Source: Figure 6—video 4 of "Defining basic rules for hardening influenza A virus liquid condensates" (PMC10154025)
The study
The authors test how temperature, the concentration of components and the strength of interactions between viral ribonucleoproteins (vRNPs) affect the physical behaviour of the cytosolic inclusions that influenza A virus forms. One tool is nucleozin, a drug that oligomerises the viral nucleoprotein (NP).

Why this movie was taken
It is from the vehicle (DMSO) control of a fluorescence loss after photoactivation experiment; other movies show nucleozin-treated cells. A549 human lung cells were infected with PR8 virus, transfected with mCherry-NP and photoactivatable GFP-NP (paGFP-NP), and imaged live after 12 h of infection. Only the paGFP-NP channel (green) is shown; NP stands in for vRNPs, and paGFP brightens after 405 nm light. The circle presumably marks the region chosen for photoactivation. One frame per second; the printed clock runs from 00:00:00 to 00:02:06. The printed scale bar reads 50 µm, which looks too large for such a cell and may be wrong.

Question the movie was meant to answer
After photoactivation in one region, what happens to the NP signal there and elsewhere in the cell over about two minutes?

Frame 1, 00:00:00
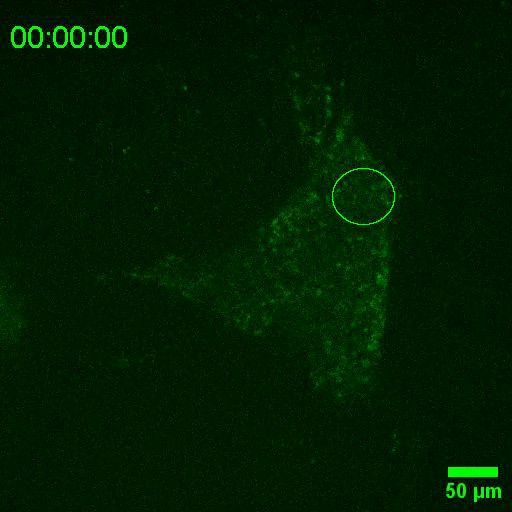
This infected A549 lung cell is at 12 h of infection, when influenza's eight genome segments are typically leaving the nucleus as vRNPs, each an RNA coated with many NP copies and carrying a polymerase. In other work, vRNPs bind Rab11a on membranes and gather near ER exit sites into liquid-like inclusions, where the segments are thought to meet and assemble into complete genomes. That job should require vRNPs to move between inclusions rather than stay locked in one, and nucleozin is used to test this by cross-linking NP. Here, with vehicle only, NP should keep its normal mobility. Photoactivation will mark one local NP pool: loss from the circle with gain elsewhere would mean exchange, while retention would mean a stiff or trapped material.

The cell appears to be in its pre-activation state, since paGFP-NP inside the circle, near one edge of the cell, is no brighter than in the rest of the cytoplasm. Faint puncta extend through the cell body and into its protrusions, some denser along the margins. They are probably NP inclusions seen through weak unactivated paGFP, although autofluorescent vesicles could contribute. The nucleus cannot be outlined with confidence, and one still frame says nothing yet about mobility.

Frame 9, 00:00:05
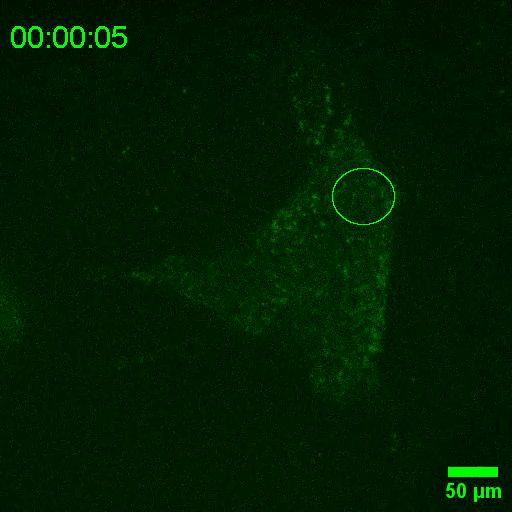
The cell is still at its pre-activation baseline: over these five seconds paGFP-NP in the circle stays as dim as the surrounding cytoplasm, so no local NP pool has been marked and exchange cannot yet be measured. The larger pattern holds, with punctate signal still denser along the two long cell margins and in the protrusion beyond the circle, which suggests that the regional distribution of NP does not change on a scale of seconds.

Individual puncta differ from one moment to the next, as would be expected if small inclusions jiggle, travel on membranes or drift out of focus. At this low signal, though, detector noise could produce the same flicker, so I would not read it as vRNP movement. The steady baseline is useful because a later rise in the circle well above it can be credited to the 405 nm light rather than to spontaneous brightening or NP accumulation.

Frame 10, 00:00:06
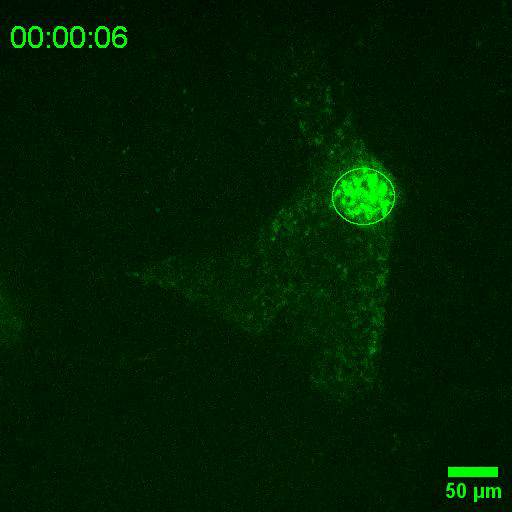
The 405 nm light has now marked a local NP pool: within one second, paGFP-NP inside the circle goes from barely visible to very bright. The light converts the paGFP chromophore to a form that 488 nm light excites strongly, so the jump reports NP already there, not NP arriving.

The marked NP forms irregular, partly merged patches separated by dark gaps. This fits vRNPs concentrated in inclusions, with the gaps probably being organelles or NP-poor cytosol, though saturation makes the patches look larger and more fused. The faint puncta elsewhere still look like unactivated NP inclusions rather than autofluorescence, because they lie where this cell's mCherry-NP is also concentrated, inside the circle as well as outside it.

A weak haze surrounds the circle, mostly along the adjoining cell margin. It could be fast-diffusing NP already escaping, but stray light or glare could also produce it. The distant cytoplasm has not brightened, so any exchange has yet to reach it.

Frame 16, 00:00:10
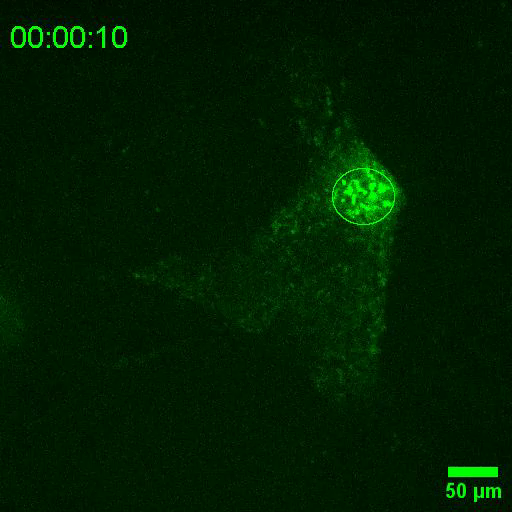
Marked NP is leaving the circle within seconds. Over these four seconds the photoactivated patches dim and thin into separate, compact bodies, while paGFP-NP rises smoothly in the cytoplasm just outside, most clearly toward the nearby protrusion and along the adjoining margin. Because this haze grows as the circle dims, glare cannot explain it, so the haze I left open earlier is at least partly escaping NP. Bleaching may add to the loss inside, but it would not produce the gain outside.

The escaping signal is diffuse rather than carried in visible bright inclusions, which suggests small mobile species: free NP, NP oligomers or single vRNPs. Transfected paGFP-NP not built into vRNPs could account for much of it. The remaining bodies largely hold their positions and are probably inclusions that release NP more slowly, although fading saturation also makes them look smaller. The far cytoplasm has not clearly brightened, so exchange so far is local.

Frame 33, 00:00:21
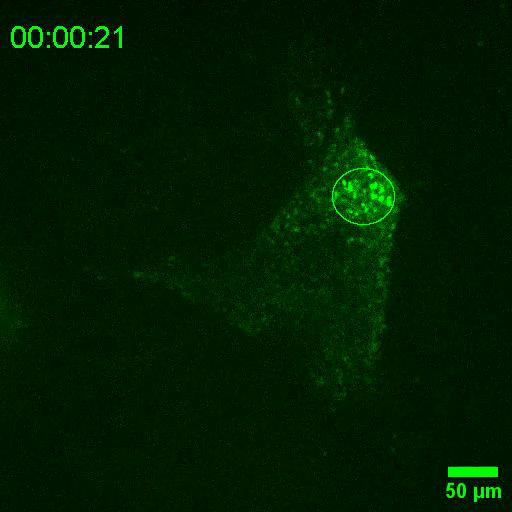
Marked NP is now building up in inclusions outside the circle, so the inclusions appear to exchange material through the cytoplasm. As the activated pool keeps dimming, discrete puncta brighten above the haze toward the nearby protrusion, just beyond the circle on the cell-body side, and along both adjoining margins. The haze itself stays nearly level rather than disappearing, as a dilute pool would if it were still being fed from the circle while it fed the inclusions. The puncta lie where this cell's mCherry-NP is already concentrated and gain signal over many seconds, though individual ones flicker, and no bright body is seen crossing the circle's edge. The simplest reading is that small mobile NP species, whether free NP or vRNPs, diffuse out and are captured by resident inclusions. Small inclusions leaving one by one could go unnoticed and contribute.

Inside, the joined patches have resolved into fewer, rounder bodies that shift only slightly. They still hold much of the mark, probably because they release NP more slowly than the dilute pool, and loss looks slower than in the first seconds. The most distant cytoplasm shows no gain clearly above flicker, so redistribution still falls off with distance.

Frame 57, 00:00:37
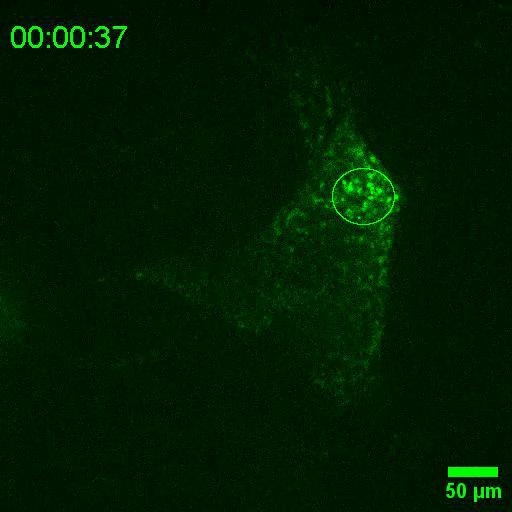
Photoactivated NP keeps passing from the marked inclusions to the rest of the cytoplasm, but now more slowly than in the first seconds. Inside the circle the bodies dim and shrink, and the cluster nearest the cell edge loosens and rearranges. Outside, puncta gain signal toward the nearby protrusion and farther down the adjoining long margin, consistent with resident inclusions continuing to take up mobile NP.

A compact body about as bright as those inside now sits just beyond the circle at the cell edge, while a bright body just inside that edge has faded or moved. An inclusion probably shifted outward, so whole-inclusion movement may add to diffusive exchange, although local filling or a focus change remains possible.

Marked puncta follow the margins and arc around a dimmer central area. This could be the nucleus or another region poor in inclusions; without a nuclear marker I can't say. Distant gain remains weak, so mixing is incomplete.

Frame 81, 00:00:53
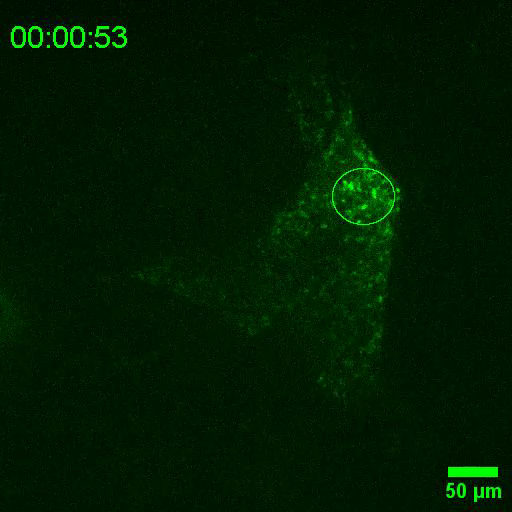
The inclusions inside the circle are now reorganising as well as slowly losing marked NP. The group nearer the cell edge, several compact bodies at the start, is reduced to one elongated bright body with weaker neighbours, while the group on the cell-body side stays nearly in place. Such quick regrouping suggests the inclusions are not held in a rigid network. The elongated body could be two inclusions touching or merging, but at this resolution I can't show fusion, and bodies leaving focus could explain some losses.

The compact body at the cell edge persists outside the circle with a dimmer companion, which makes a momentary focus flicker less likely and supports local inclusion movement.

Outside, puncta remain marked along the long margin and in the nearby protrusion, but gain little overall. Continued loss inside without a matching visible gain may reflect dilution of NP through a large cytoplasm, with bleaching probably contributing. Redistribution is therefore still incomplete.

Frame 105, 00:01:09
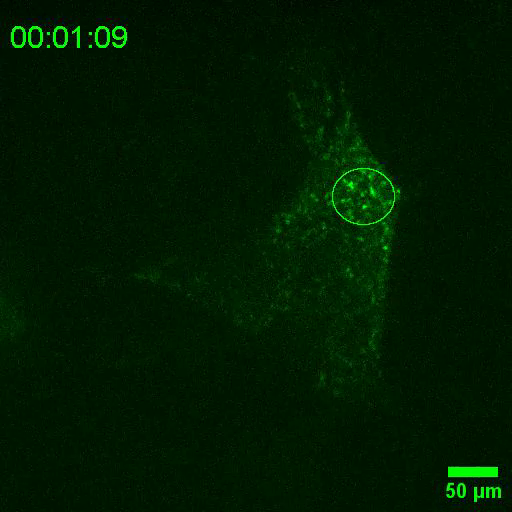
The marked inclusions now lose NP only slowly, while at least one strongly marked NP focus has arrived outside the circle. Inside the circle, most bodies persist with little further dimming, as expected if the fast-escaping pool is largely gone and what remains is NP bound in inclusions that exchange more slowly.

On the long margin beyond the circle, a compact punctum nearly as bright as the marked bodies appears at 00:01:00, essentially within one second, and then stays roughly in place. Puncta elsewhere gained signal over tens of seconds, so gradual filling from the cytosol does not explain it. It carries more paGFP-NP for its mCherry-NP than most of its neighbours, which would fit a small inclusion brought out of the activated region or one stepping into focus. I can't trace its path back to the circle.

The elongated body near the cell edge separates into rounder spots and lengthens again, now tilted. That weakens my suggestion of merging: neighbouring inclusions probably jostle and touch briefly. Puncta in the nearby protrusion stay marked, but the far cytoplasm remains weak, so mixing is still incomplete.

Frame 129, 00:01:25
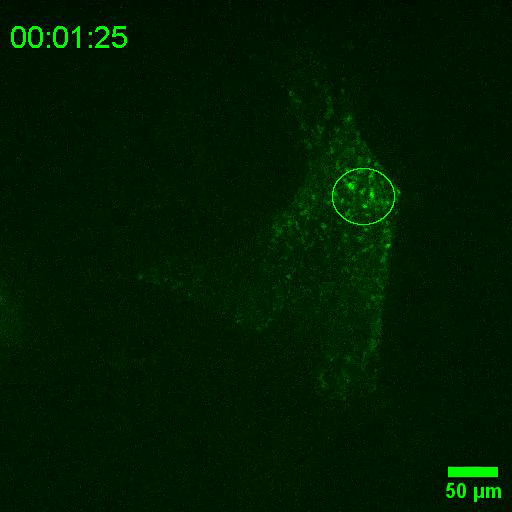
The inclusions are in a slow-exchange phase: marked NP drains only slightly from the circle, and the bodies that keep it stay close to where they were. The brightest on the cell-body side hardly moves and looks rounder, while several weaker neighbours sink toward the level of the surrounding cytoplasm. Larger or denser inclusions may simply hold more NP and so take longer to empty, although bleaching and focus drift could also remove the faint ones first.

The elongated body near the cell edge is again short and upright, which fits neighbours shifting against each other rather than lasting fusion. The focus on the long margin persists, a little dimmer, with marked puncta beside it. After 25 seconds almost in place it is no longer travelling quickly, so it is probably an inclusion held there, perhaps on a membrane.

Outside, puncta are now similarly bright on both flanks of the cell body, but show no clear further gain. Delivery of NP has probably slowed to near the rate of bleaching and dilution, with the circle still the brightest region.

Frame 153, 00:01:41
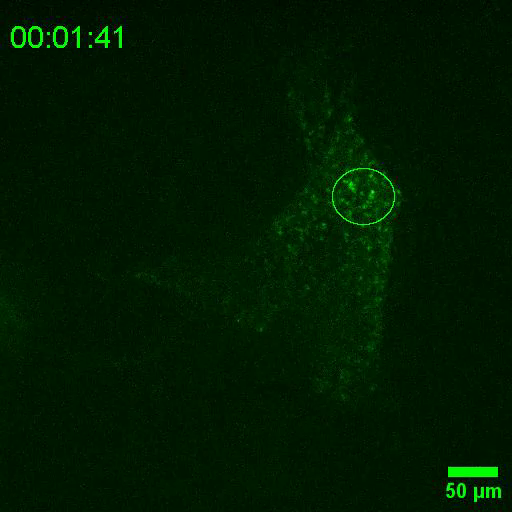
The infected cell remains in the slow-exchange phase: the circle loses little more marked NP, and the outside cytoplasm shows no sustained gain. Two inclusion groups still hold most of the mark, but their shapes keep changing. The brightest body, on the cell-body side, stretches from a round spot into a slanted one with a weaker neighbour beside it, while the body nearer the cell edge becomes a bright spot with a dimmer tail. Neighbouring inclusions probably shift and touch within a small area, since none clearly travels far; real deformation or fusion can't be resolved.

The focus on the long margin flickers but stays much brighter than nearby puncta until 00:01:37, then is gone within about a second, as abruptly as it came after some 37 seconds in place. Loss of NP from a resident inclusion would be gradual, so the whole body probably moved off or left the focal plane; no bright spot is seen leaving it.

Puncta on both flanks and in the nearby protrusion remain marked but look slightly dimmer, so bleaching may now offset any further delivery.

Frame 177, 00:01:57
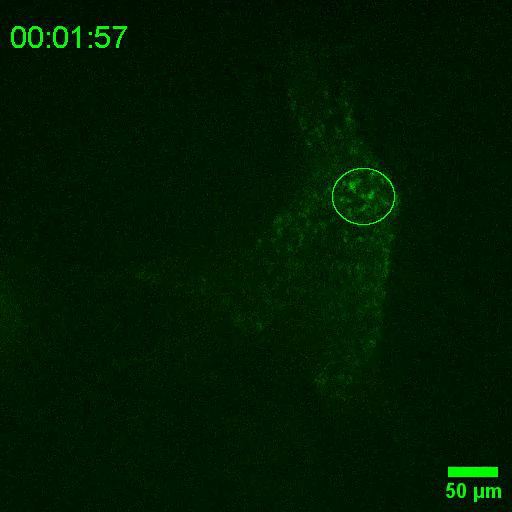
The cell stays in slow exchange: after nearly two minutes, the same two inclusion groups in the circle still carry the strongest paGFP-NP mark, with little further net loss. They keep changing shape within a small area. The cell-body-side inclusion goes from slanted to rounder with a weak flank, and the one nearer the cell edge shortens and tilts. This still fits loosely tethered neighbours, probably held on membranes, jostling without travelling far.

Outside, marked puncta persist along both flanks and in the nearby protrusion but gain no signal. By the last seconds they look dimmer and softer across the whole cell, including inside the circle, so a slight focus shift with bleaching explains this better than inclusions dissolving.

The mark has therefore behaved as two pools: one that spread within seconds, and one that inclusions keep much longer. The second need not be immobile, since NP leaving one inclusion may be recaptured by a neighbour within the circle.

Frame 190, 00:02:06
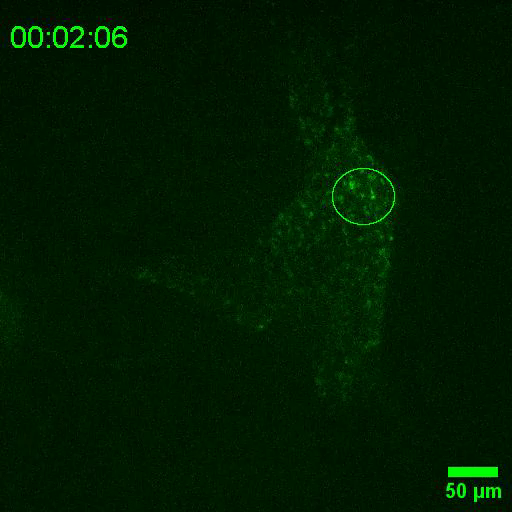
The cell ends the recording with most of the fast-moving NP redistributed and a smaller share still held in inclusions inside the circle. Puncta sharpen again across the cell body, both flanks and the distant process, all at about the same time, so the softening I noted at 00:01:57 was mainly a focus shift rather than bleaching or inclusions dissolving.

Inside the circle, the two longest-lived inclusions remain in place but keep changing shape: the one nearer the cell edge is now a compact spot with a thin tail, the other short and upright. Their weaker neighbours differ little from puncta outside.

Over two minutes, then, NP in this vehicle-treated cell leaves the activated region, quickly at first and then slowly, and marks inclusions elsewhere. That fits a material that exchanges its components, as segment assembly would probably need. Because the tag reports NP, free NP and vRNPs cannot be separated, and any effect of nucleozin needs the treated movies.

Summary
In infected cells, vRNPs (RNA coated with NP) gather in cytosolic inclusions; other work links these to Rab11a membranes and genome assembly. This vehicle-treated cell showed that NP in such a region is largely mobile. Until 00:00:05 the circle was as dim as the surrounding cytoplasm. At 00:00:06 photoactivation revealed NP in irregular patches. By 00:00:10 these were thinning while smooth paGFP-NP signal rose just outside, so a mobile fraction escaped within seconds. By 00:00:21 puncta near the circle were brightening above a haze that stayed level; they coincide with existing mCherry-NP inclusions, which were probably capturing NP. About half the added signal had left the circle by 00:00:26 to 00:00:34. By 00:00:53 the circle held only a few bright bodies, with marked puncta along the margin and in the nearby protrusion. Loss then slowed. One strongly marked focus appeared on the long margin at 00:01:00 and vanished just after 00:01:37, each within about a second. From 00:01:25 to 00:02:06, two long-lived bodies shifted shape in place while weaker neighbours sank toward the surrounding level. NP thus behaved as a fast pool and a slower, inclusion-held pool. Bleaching, roughly 35% between activation and the end judging from the distant cytoplasm, accounts for much of the late dimming.

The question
Marked NP leaves the activated region, fastest within the first tens of seconds, and appears elsewhere, first as nearby haze and then in puncta. Roughly 15% of the added signal remains in the circle at two minutes, or about 22% after correcting for bleaching; both are approximate because the first frames are partly saturated. The movie answers the question clearly for local loss and nearby gain: compare 00:00:05, 00:00:06, 00:00:10, 00:00:21 and 00:00:53. It answers only partly for the whole cell: allowing for bleaching, the mid-distance cytoplasm gains slightly, but the farthest parts show no clear gain. In one nucleozin-treated cell of the same study the circle kept about 40% of its added signal, uncorrected and more saturated at the start, which suggests slower loss, but one cell of each kind cannot establish the drug's effect. NP signal does not separate free NP from vRNPs.

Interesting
1. Inclusions in the circle empty unequally: two keep the mark to 00:02:06 while neighbours fade. Larger or denser inclusions may release NP more slowly, or neighbours may recapture it. Moderately sure of the difference, unsure of the cause. Test: activate single inclusions and relate loss rate to size, tracking in 3D.

2. Puncta outside brighten after diffuse haze (00:00:10 to 00:00:21), at sites already rich in mCherry-NP. This suggests exchange through the cytosol rather than mainly by inclusion traffic, although a cell-edge body from about 00:00:31 and the focus of 00:01:00 suggest that whole inclusions sometimes move. Fairly sure of the sequence, less of the carrier, since free transfected NP could do this. Test: repeat with NP mutants that cannot bind RNA, or label viral RNA alongside NP.

3. Long-lived inclusions change shape without travelling far. They may be liquid-like yet tethered to membranes, or simply unresolved neighbours jostling. Low confidence, as focus changes look similar. Test: fast super-resolution imaging with Rab11a and ER markers, with and without microtubule disruption.

